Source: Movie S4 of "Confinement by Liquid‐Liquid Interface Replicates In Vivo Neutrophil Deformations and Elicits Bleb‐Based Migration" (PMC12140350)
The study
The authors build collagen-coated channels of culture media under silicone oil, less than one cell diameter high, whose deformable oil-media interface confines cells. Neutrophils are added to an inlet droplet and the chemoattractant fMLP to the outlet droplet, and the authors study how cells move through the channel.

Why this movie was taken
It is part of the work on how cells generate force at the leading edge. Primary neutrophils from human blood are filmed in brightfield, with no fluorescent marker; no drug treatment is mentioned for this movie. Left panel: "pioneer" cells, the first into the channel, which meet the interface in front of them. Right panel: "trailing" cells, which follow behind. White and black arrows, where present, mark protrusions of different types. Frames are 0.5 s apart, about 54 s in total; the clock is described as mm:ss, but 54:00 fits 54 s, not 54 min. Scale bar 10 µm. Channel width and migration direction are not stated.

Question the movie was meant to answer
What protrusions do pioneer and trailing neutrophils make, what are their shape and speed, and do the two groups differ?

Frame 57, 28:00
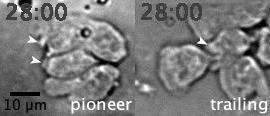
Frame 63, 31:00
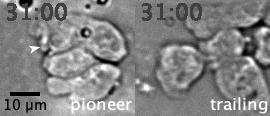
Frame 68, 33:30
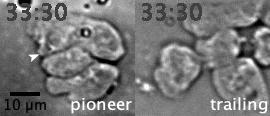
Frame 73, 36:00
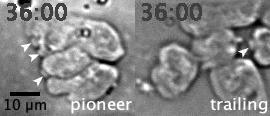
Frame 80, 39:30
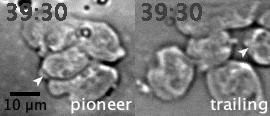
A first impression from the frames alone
Pioneer bulges appear in about a second, stop, and are kept, so the front may advance by ratcheted blebs. Seen: pale bulges 1-2 µm deep appear at 26:00-27:00, 32:30, 35:30 and 48:30-49:30, then hold. The old bright rim stays inside and later fades, and no clear retraction is seen. The upper cell's faint front still gains several micrometres by the end. Known: many free blebs retract as a new contractile cortex assembles, while confined cells can keep blebs. Inference: the membrane bulge props the oil interface open, cytoplasm fills it, and the gain is locked in before retraction. Interfacial tension would then set both the size and the stopping of each bulge. Actin-driven pseudopods are not excluded in brightfield.

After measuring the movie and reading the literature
Quick neutrophil bulges persist, but advance is unclear
In one short film of leading human neutrophils at an oil boundary, five of five quick bulges that could be measured were still there at the end, but one cell mostly refilled lost ground, the other's front crept smoothly, and in another film a leading cell's bulges mostly collapsed.

The tests that would decide this question cannot be run on these files: membrane with actin in the same primary cells, the position or tension of the oil interface, and drug-treated movies. What follows is one short film with two pioneer cells, plus one labelled cell in each of two other films.

The quick bulges are real. After correcting for flickering brightness, five of five measured patches turn from dark to pale in about 1-2 s and are still pale at the end, roughly 16-27 s later. The patches were picked by eye, and a sixth was dropped because an arrow probably overlaps it. The old rim stays inside and fades. Two earlier pale margins in the same film were lost, so persistence is not universal even here.

The ratchet is weaker. The upper cell's faint front creeps at 0.16-0.30 µm/s in nine tracks without clear steps, while the same follower detects a 1.7 µm bulge step. In the middle cell, bulges refill ground lost earlier, with net changes of -1.3 to +1.3 µm over four rows. At the clearest event the outer halo edge moves only 0.3-0.5 µm. Against my reading, steps on the upper cell's flank do go with ground that is kept; I could not measure that gain.

The labelled neutrophil-like cells disagree with each other. In Movie 6, bulges lose rim actin as they expand and regain it in about 7-8 s, as blebs do; 20 of 26 lose half their height before the next, and the cell does not advance. Sideways sliding may inflate that count. In Movie 7, four of four bleb groups are largely kept at 28 s, but one later sinks back.

The authors already identify and count these bleb-like structures and argue that they push the interface. I found no plot of retention, but the image of Figure S11 could not be shown. A review already says migrating cells often advance by stabilising blebs, and loaded Dictyostelium show abrupt blebs with a fading actin scar.

I take ordinary persistent blebs filling recesses as most likely, about 65%, with the ratchet at 20%. Why blebs are kept in one pioneer and lost in another is untested; it needs many cells with membrane, actin and interface imaged together.

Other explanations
1. Ratcheted blebs that carry the front, tension setting their size (first reader): about 20%. For: 5 of 5 fills kept; flank steps with kept ground; one-cell staircase in Movie 7. Against: smooth upper front; middle cell net change -1.3 to +1.3 µm; 20 of 26 Movie 6 blebs halve, without advance. The tension part is untested.

2. Fast actin protrusions: about 8% for the five bulges. Against: 1-2 s onset, rim left inside; actin-poor rim in the labelled cell. The smooth upper front itself may be actin-driven; brightfield cannot decide.

3. Optical change (interface or focus shift turning the halo pale): about 7%. For: outer halo edge moves only 0.3-0.5 µm; flicker. Against: changes are local and lasting, the spot is stable.

4. Short window makes persistence look permanent: probably contributes to any of these. Movie 4 leaves 16-27 s after each event, while Movie 6's median half-time is 20 s.

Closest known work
Nearest: PMC3989058 (opened; review) says that in migrating cells forward movement is often achieved by bleb stabilization that precludes significant retraction. That is the core of the finding. What is left: persistence times in neutrophils at an oil interface, and the contrast between two pioneers.
PMC7007555 (opened; Dictyostelium under load): abrupt blebs leave an F-actin scar that dissipates over tens of seconds, a cortex reforms, blebs replace pseudopods. Differs in organism and agarose overlay.
PMC5051935 (opened; Dictyostelium in 1.7-3.8 µm channels): blebs in under 1 s, scar gone in seconds. Differs in rigid walls.
PMC12699424 (opened; only abstract text): membrane stabilises into a cap while a new cortex forms.
PMC5532237 (abstract only): blebs prefer concave regions.
PMC5800805 (opened): little on retention.
PMC12140350 (source, opened): same movie and bleb identity; retention not measured in what I read.

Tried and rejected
Gradient and dark-band trackers slipped on arrows and faint bands (rows 'up30-36' and 'midlow'; upper-front tracks). Those numbers are not used; a narrow-window follower with a positive control replaced them. The outer-halo crossing failed on the upper flank rows, so flank advance is unmeasured. Drift and flicker do not explain the bulges. The sixth strip was dropped for probable arrow overlap. Movie 6 radius was read at fixed angles, so a bleb sliding sideways counts as loss; some clusters may be duplicates or run into the film's end. 20 of 26 is therefore approximate. All 40 calls were used, so no further test could be run on this check.

